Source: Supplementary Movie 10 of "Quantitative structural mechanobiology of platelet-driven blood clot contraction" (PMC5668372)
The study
The authors clot human platelet-rich plasma from healthy donors with calcium chloride and thrombin. They film platelets and the fibrin network by time-lapse confocal microscopy, and measure clot mechanics separately, to study how single platelets act on fibrin during the period known as clot contraction.

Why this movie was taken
It is a 3D perspective view of the clot interior; companion movies show the region near the clot edge. Platelets are green (calcein AM) and fibrin is red (Alexa Fluor 594-labelled fibrinogen); yellow is where the two colours overlap in the display. No inhibitor is mentioned for this movie. Single panel, with a white box outlining the imaged volume; stacks in the study were about 35 µm thick, with slices 0.8 µm apart. The printed clock runs from 0 to about 40.5 min over 59 frames (about 42 s apart if evenly spaced). The scale bar appears to read 20 µm. It is unsure whether the glass was detergent-treated to prevent fibrin attachment.

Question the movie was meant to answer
Do platelets and the fibrin network in the clot interior change in position or arrangement over time, and if so how, where and when?

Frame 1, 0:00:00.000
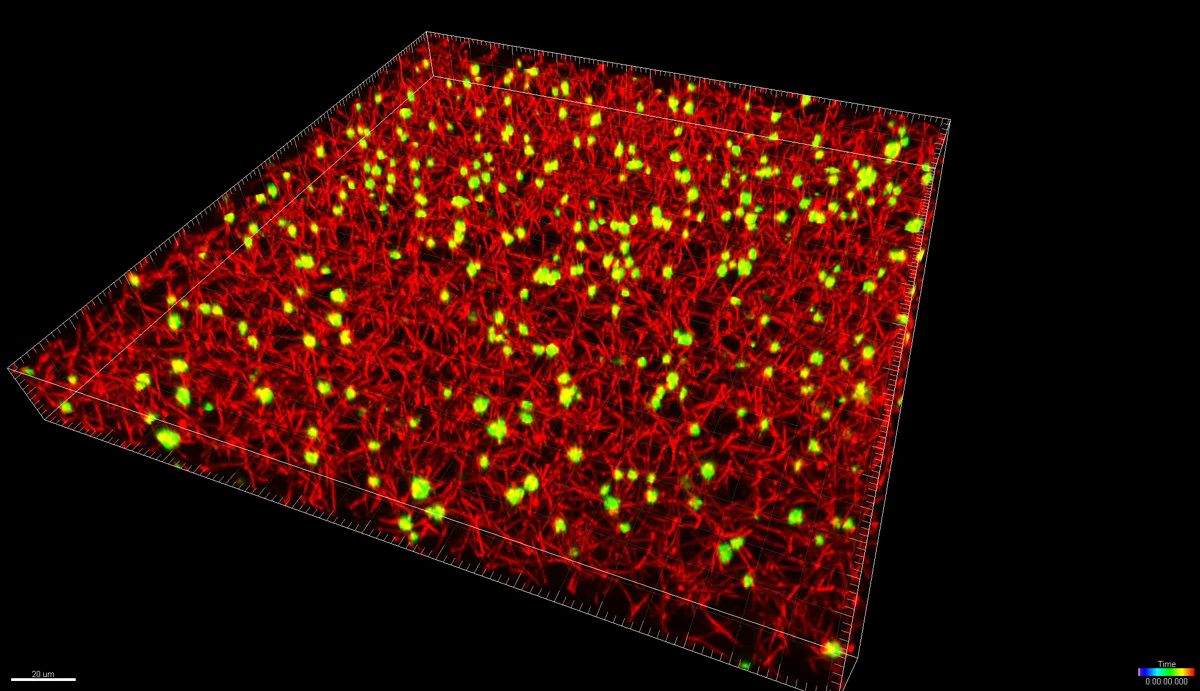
Thrombin has already turned this plasma into a clot, and platelets now sit within a finished-looking fibrin scaffold that they have not visibly remodelled. Thrombin cleaves fibrinogen to fibrin, which polymerises into branching fibres, and it also activates platelets through their PAR receptors. From other work, activated platelets bind fibrin through integrin αIIbβ3, extend filopodia and pull on fibres with actin and non-muscle myosin II. Summed over many cells, that pulling shrinks and stiffens the clot. The movie asks whether cells deep in the clot, with fibres on all sides, rearrange themselves and the network.

Here the Alexa-labelled fibrin forms a fairly even mesh of distinct fibres with open pores, without obvious dense knots or fibre-free zones around cells. Clock zero therefore probably falls after gelation but before much contraction. The calcein-loaded platelets, which have living esterases and intact membranes, are scattered as compact single cells and small groups; a few larger aggregates have probably already formed through fibrinogen bridging. Fibrin signal coincides with most platelets, which fits fibrin(ogen) held on their surfaces, though fibres overlying them in the 3D projection could add to it. Filopodia are not resolved, so activation and traction must be judged from later movement.

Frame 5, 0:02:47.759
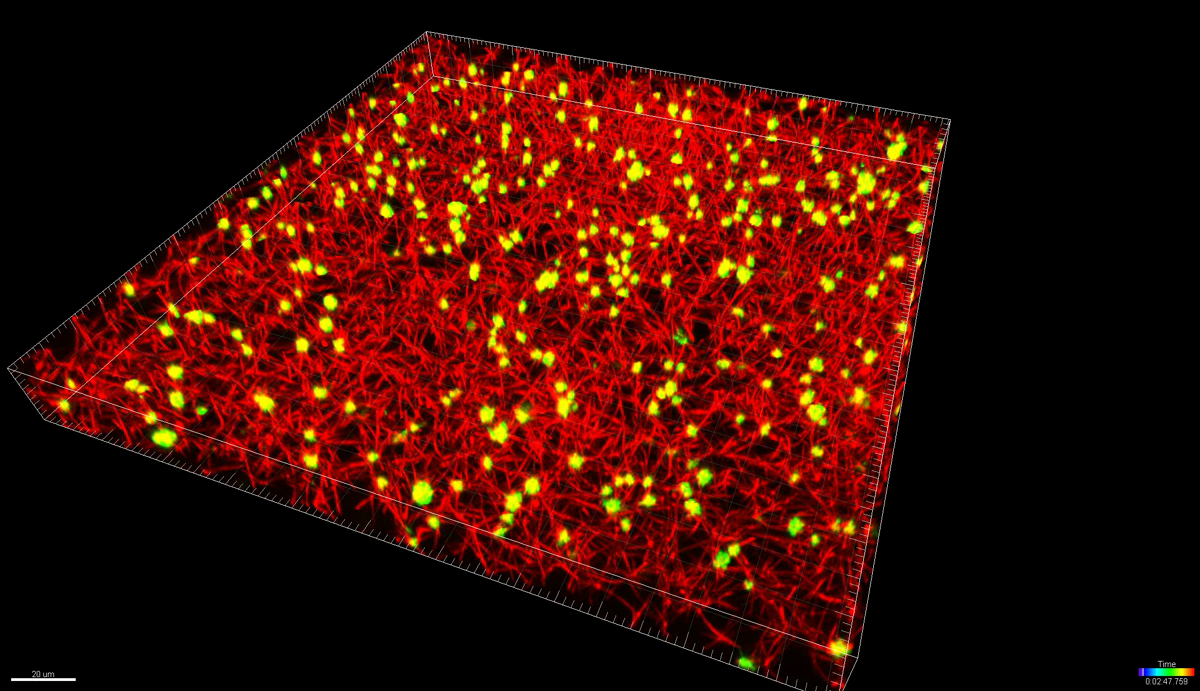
Fibrin is still being added across the whole clot, while platelets close up in only a few places. From the first minute fibrin signal climbs by roughly 10–20%, at the left, centre, right, back and front alike, and almost every calcein-loaded cell now carries more of it. A rise this even, with most neighbours holding their places, fits remaining fibrinogen still polymerising onto fibres and platelet surfaces, so the scaffold was less finished at clock zero than I suggested. Platelets drawing fibres in should instead brighten the mesh mainly around cells. A change in detected brightness could mimic the rise.

The network also carries most platelets together by about 1–2 µm toward the front, which may be early strain or simple drift. A few neighbouring platelets, toward the back and near the left side, now sit as tighter, brighter clumps. This is what αIIbβ3-anchored, myosin-driven pulling should produce, though overlap in projection could contribute. One small group near the centre loses much of its calcein signal, perhaps through dye leakage or movement out of the volume.

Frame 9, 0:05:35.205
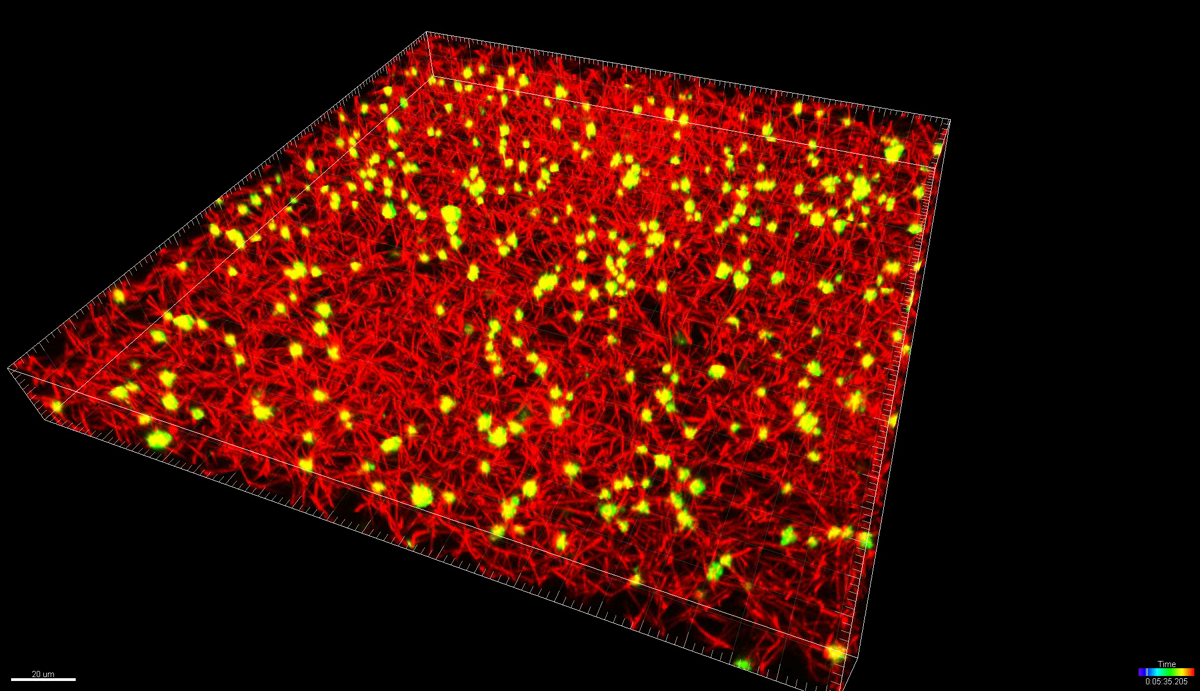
The interior is now moving mainly as a connected sheet, with only a few platelet groups closing up within it. Many platelets have shifted a few micrometres toward the front-left while keeping their neighbours: the short chain near the centre travels without shortening. This fits cells tethered to one elastic fibrin network and carried by its displacement, though stage drift could add to it. A side view of the same clot shows that it also sinks slightly as it creeps forward, most at the front-right, so part of the apparent forward shift is downward.

Local pulling remains plausible where a pair beside the left edge has become one tight clump and a column of platelets behind it is more compact. Two dim bodies near the front grow into bright, rounded ones, while the fading cell right of centre dims further. Calcein gain is hard to explain inside a cell, so platelets are probably entering the imaged depth as the clot sinks. Fibrin signal still rises everywhere, but more slowly, as expected if the free fibrinogen is running out.

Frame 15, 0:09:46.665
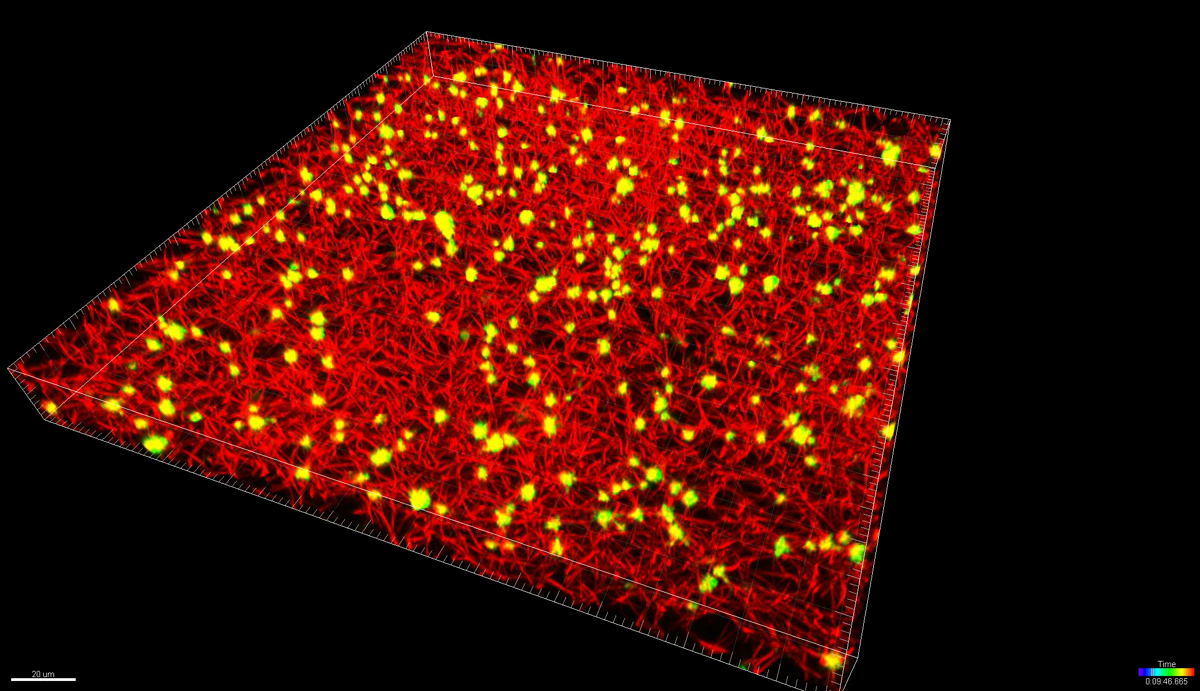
The interior keeps creeping toward the front as a connected network, and it is sinking unevenly rather than visibly contracting. Most platelets keep their neighbours and travel a few micrometres. The loose arc of platelets in the front-right region moves farther than the large aggregate nearer the middle of the front margin, which barely shifts. Strain in the fibrin could do this, but the same clot seen from the side sinks by perhaps 1–2 µm at the front-right and hardly at all at the back-right, so slight tilting probably explains much of the difference. Perspective exaggerates it further.

The arc itself closes only slightly, consistent with weak local traction. Fibrin around it does not thin, and the rounded, fibre-poor gap at the front corner was already there at 5:35 and simply travels with the mesh. Movement through depth does contribute: two platelets on the front margin fade, one after briefly brightening, and a rounded one appears behind the centre. Neither wholesale compaction nor clearly increasing aggregation is visible yet.

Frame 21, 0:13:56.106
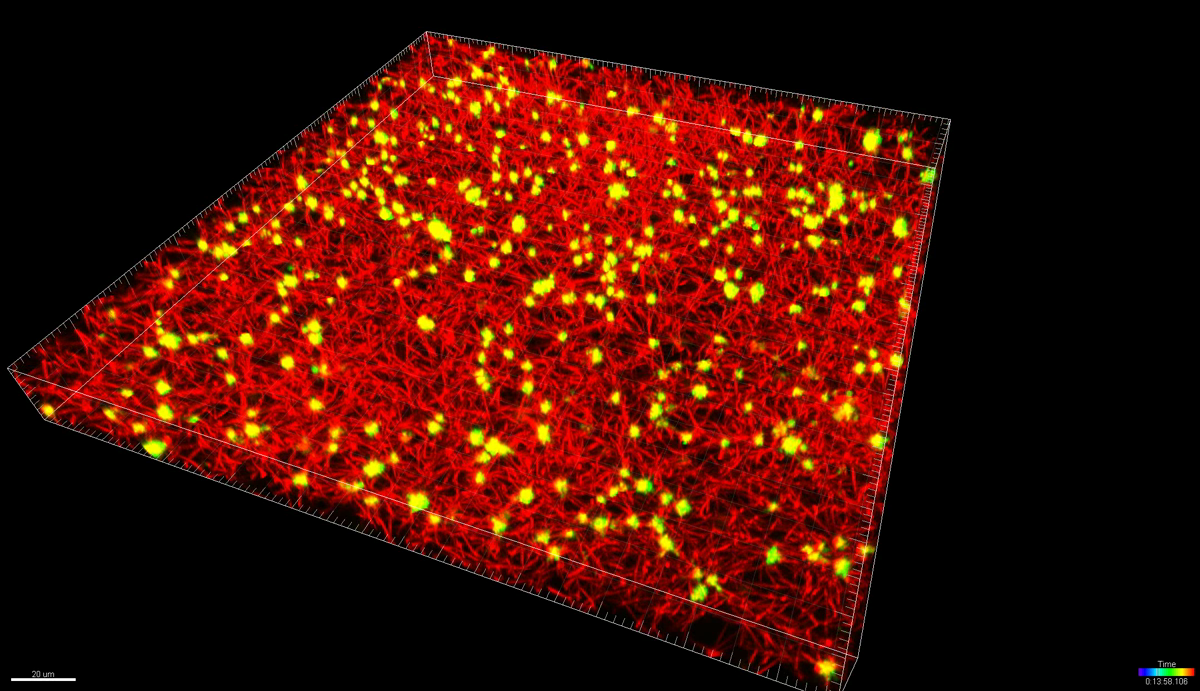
The clot is beginning to lift and pull inward at its back-right corner. Until about 11 min the right side creeps no faster than the rest; by 13:56 its leftward speed has nearly tripled, to almost 1 µm/min, while platelets at the front-left and the large front-margin aggregate hardly move. Perspective cannot explain this, because the movement is largest far back.

The back-right aggregate shows it best. It moves left from about 11:50 and then veers upward: from the side it rises from the lower half of the imaged volume to its top between about 12:30 and 13:56, while platelets in front of it move left and slightly forward. From about 13:15 the lower face of the clot tilts up at that corner and leaves a wedge with neither fibrin nor platelets beneath it, so the dark corner is a real gap under the network. Diverging paths rule out rigid stage drift. An attachment below or beyond the corner has probably yielded, letting a network tensed by many myosin-driven platelets peel away.

New calcein-loaded platelets enter across the right edge, as expected if outside material follows. The neighbouring platelet group narrows from side to side, consistent with local contraction, though overlap may exaggerate it.

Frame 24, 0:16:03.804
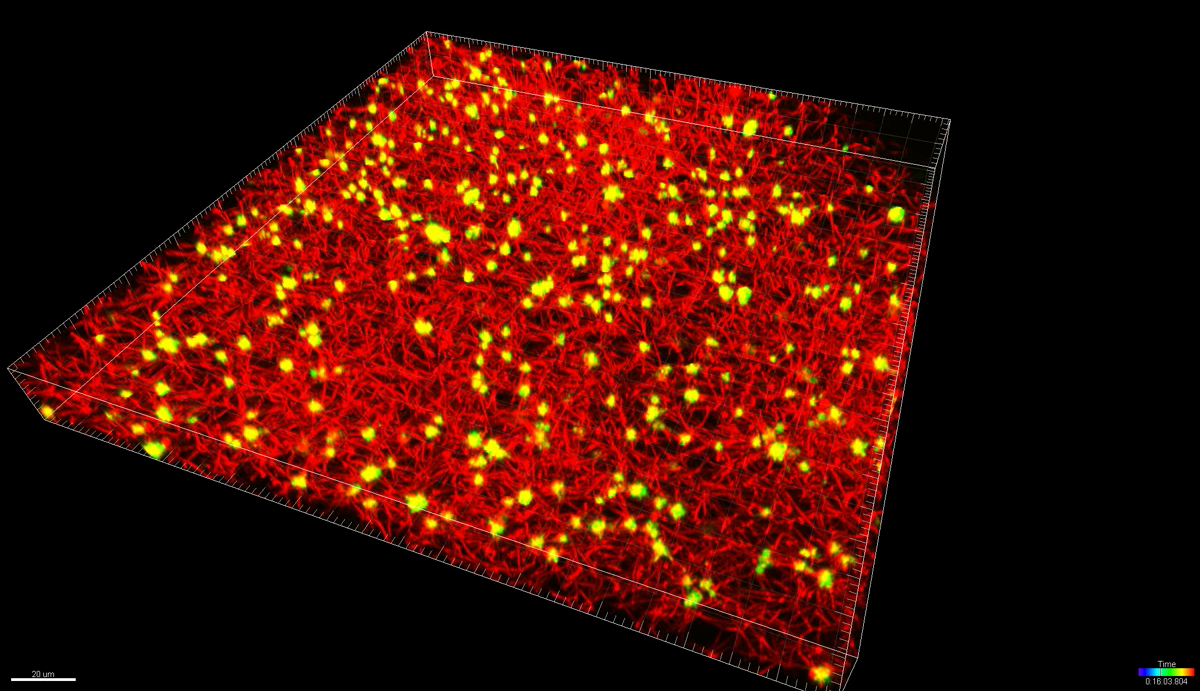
The back-right corner of the clot peels away from below while the right-hand network recoils inward. By 14:40 the large aggregate there has gone; seen from the side, the rising network carried it out through the top of the imaged volume. By 15:21 the corner is almost empty of both labels, and by 16:04 the gap reaches at least 25 µm along the right margin at the top and farther near the floor. The lower face stays a clean, slanting fibrin surface with empty space beneath, which fits progressive detachment better than fibres breaking throughout the corner. The bright aggregate farther left along the back margin is a different body that was already there.

Elsewhere platelets near the right margin move leftward faster as the peeling advances, by more than 1 µm/min, while front-left cells barely move. Speeding up as the attachment yields suggests that tension already stored in the fibrin is being released, probably tension built by actomyosin traction, which this movie cannot test. Two large platelet bodies right of centre close their gap by about a third, step by step, which fits network shortening between them, although projection could contribute.

The elongated cluster behind them breaks into smaller bodies and partly disappears, so its earlier narrowing was probably partly overlap.

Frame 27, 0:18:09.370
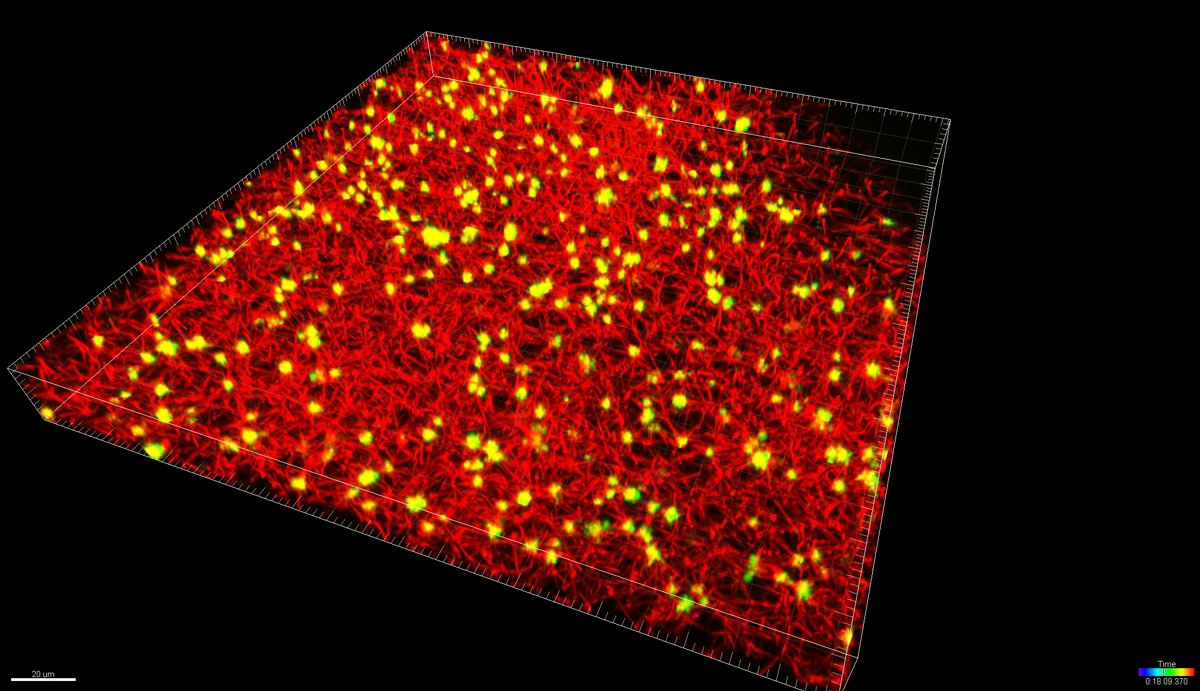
Peeling of the clot from below reaches its fastest inward recoil and spreads forward from the back corner. From the side, the slanting lower face recedes farther and the gap now also runs forward beneath the right margin, which is why fibres thin leftward and forward of the corner. The large platelet body beside it shrinks and loses fibrin overlap within about 1.5 min; the lifting network has probably carried it out of the imaged volume.

Platelets right of centre and in the front-right travel about 2–4 µm leftward and toward the front in 2 min, fastest near 17 min, whereas front-left cells barely move. Between about 14 and 18 min the right half of the network shortens from side to side by about 5%, roughly three times as much as the left half, so it is truly deforming. Release of stored tension explains the burst, with continuing platelet traction probably sustaining it. Outside material follows: new platelets enter at the right margin as one leaves at the front corner.

The two large bodies that were approaching each other now touch, but the right one also shrinks. Retraction of one onto the other is possible, but so is movement through depth, which bodies newly brightening near the back margin also suggest.

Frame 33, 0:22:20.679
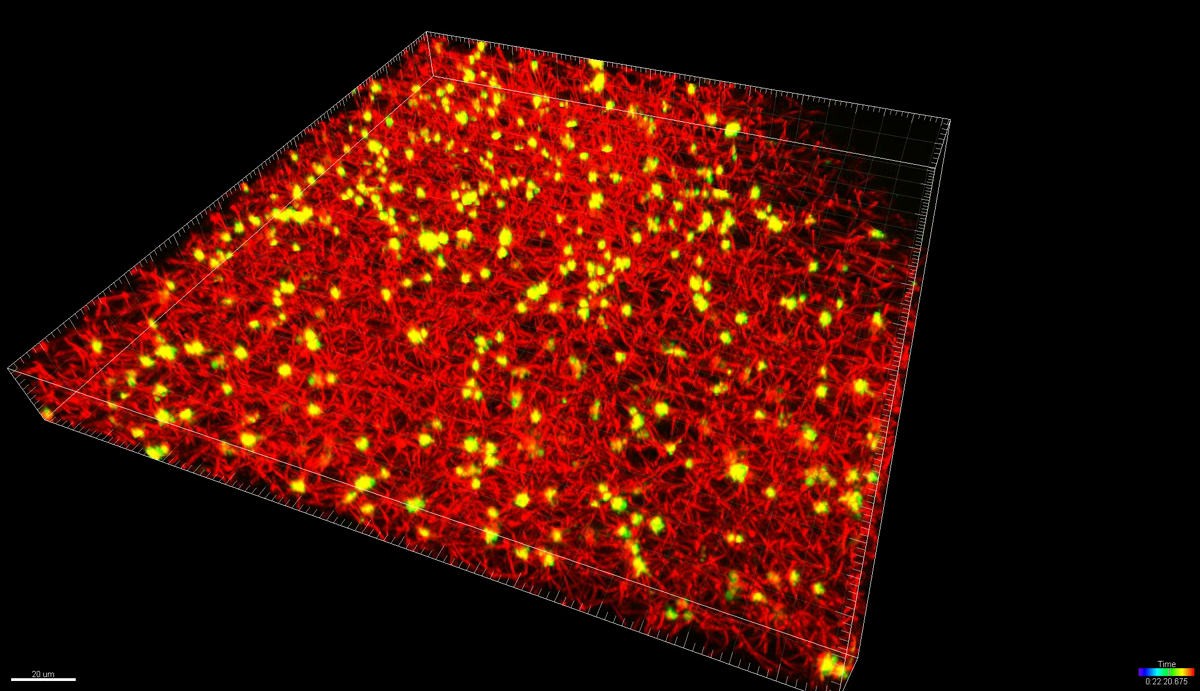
The right half of the clot keeps moving, but the leftward recoil is fading and the travel turns toward the front. Platelets near the right margin cover roughly 6–7 µm in about 4 min, most of it frontward, with displacement fading to little at the front-left. The right half shortens by another 2% or so from side to side, less than during the burst, as expected if the tension freed by detachment is largely spent and slower actomyosin traction now dominates; perspective exaggerates the front cells. The gap beneath the back-right corner still widens, but slowly, and a large platelet cluster enters at the front-right corner, as expected if outside network follows.

The large platelet body in the right-hand interior, with fibres radiating from it, loses the separate outline of its small companion and becomes rounder. This fits local retraction, but overlap or depth could do the same. To its left, fibre-bounded pores widen between platelets, so fibrin is not simply compacting evenly.

Several platelets along the front margin lose calcein while a fibrin-rich body stays in place. A cell leaving the imaged depth should lose both labels, so loss of dye from the platelet, perhaps through a leaking membrane, is likelier.

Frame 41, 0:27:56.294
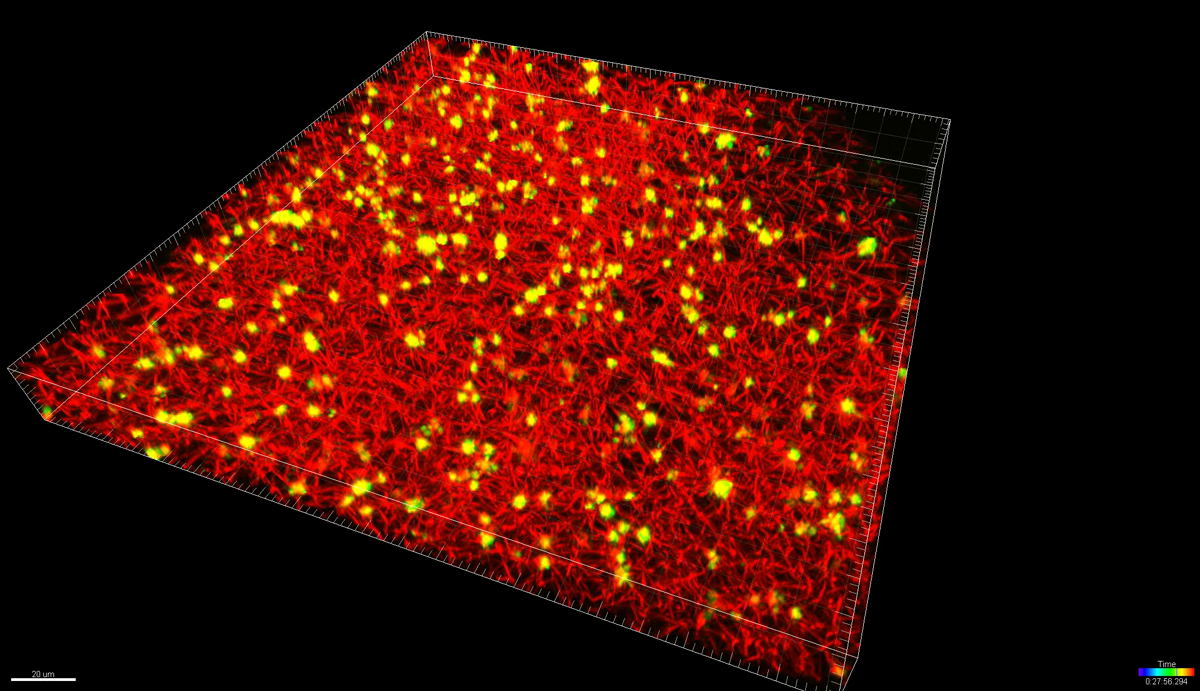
The right-hand clot continues toward the front-left at a slackening pace, and the gap left by detachment begins to close from above. Platelets in the right interior travel roughly 6–8 µm in 5.6 min, while left-side cells barely move; the large right-hand body slows from about 1.6 to 1 µm/min. The fibrin between must still be strained, probably by summed actomyosin traction meeting more resistance, though perspective exaggerates the front cells.

From about 25 min fibres spread gradually back over the upper part of the back-right margin, and a platelet there becomes larger and brighter. From the side the gap beneath is still open, so network from beyond the volume is moving in above it. The cluster that had entered the front-right corner leaves again within about 3 min, consistent with forward movement.

The large right-hand body keeps its radiating fibres, as expected of an anchored, pulling aggregate, but its neighbours largely keep their spacing and travel with it, so bulk transport still exceeds local clustering. Meanwhile more platelets change one by one, on the nearly still left side as well: bright calcein cores shrink and break into lobes while fibrin signal on them persists.

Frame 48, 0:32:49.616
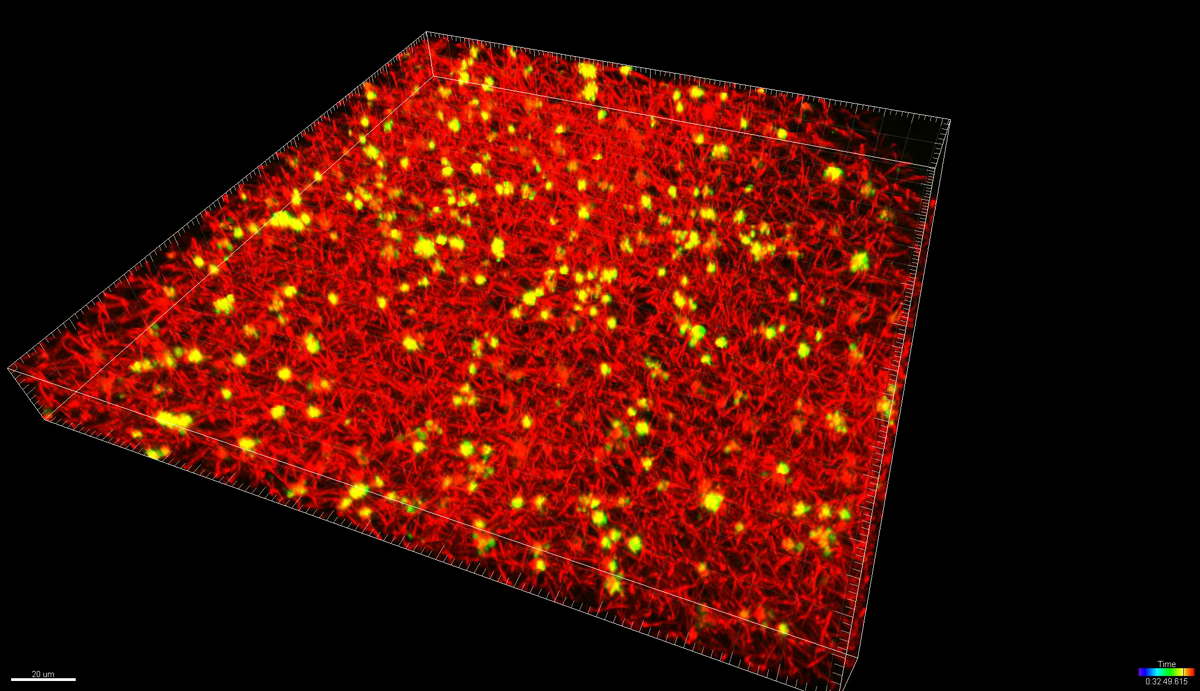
The lifted back-right part of the clot is settling again, and fibrin and living, calcein-retaining platelets steadily fill the margin beside the corner. The return is a continuous creep from about 28 to 33 min, not a step. Seen from the side the network at the back-right sinks by roughly 1–2 µm while advancing, and the space beneath narrows without closing; the extreme corner is still sparse at 32:49. Platelets on the right travel about 4–7 µm in 4.9 min, more toward the front than leftward, while front-left cells move only about 1 µm, so the network between them must still be deforming. Perspective exaggerates the front cells.

Individual platelets are also changing state. A compact bright body by the right margin becomes a lobed, patchy, fibrin-rich one between about 30:00 and 30:45, and a cluster behind it resolves into smaller bodies. The same happens to isolated cells in the nearly still left half: one widens and turns lobed while close neighbours stay round and bright. Cell-by-cell timing argues against a shift of the whole clot or imaging plane. Procoagulant ballooning, known in aggregated human platelets (PMC5459805), or spreading followed by membrane leakage could produce it; no marker here tells them apart.

Neighbouring right-side platelets mostly keep their spacing, so transport still exceeds clustering.

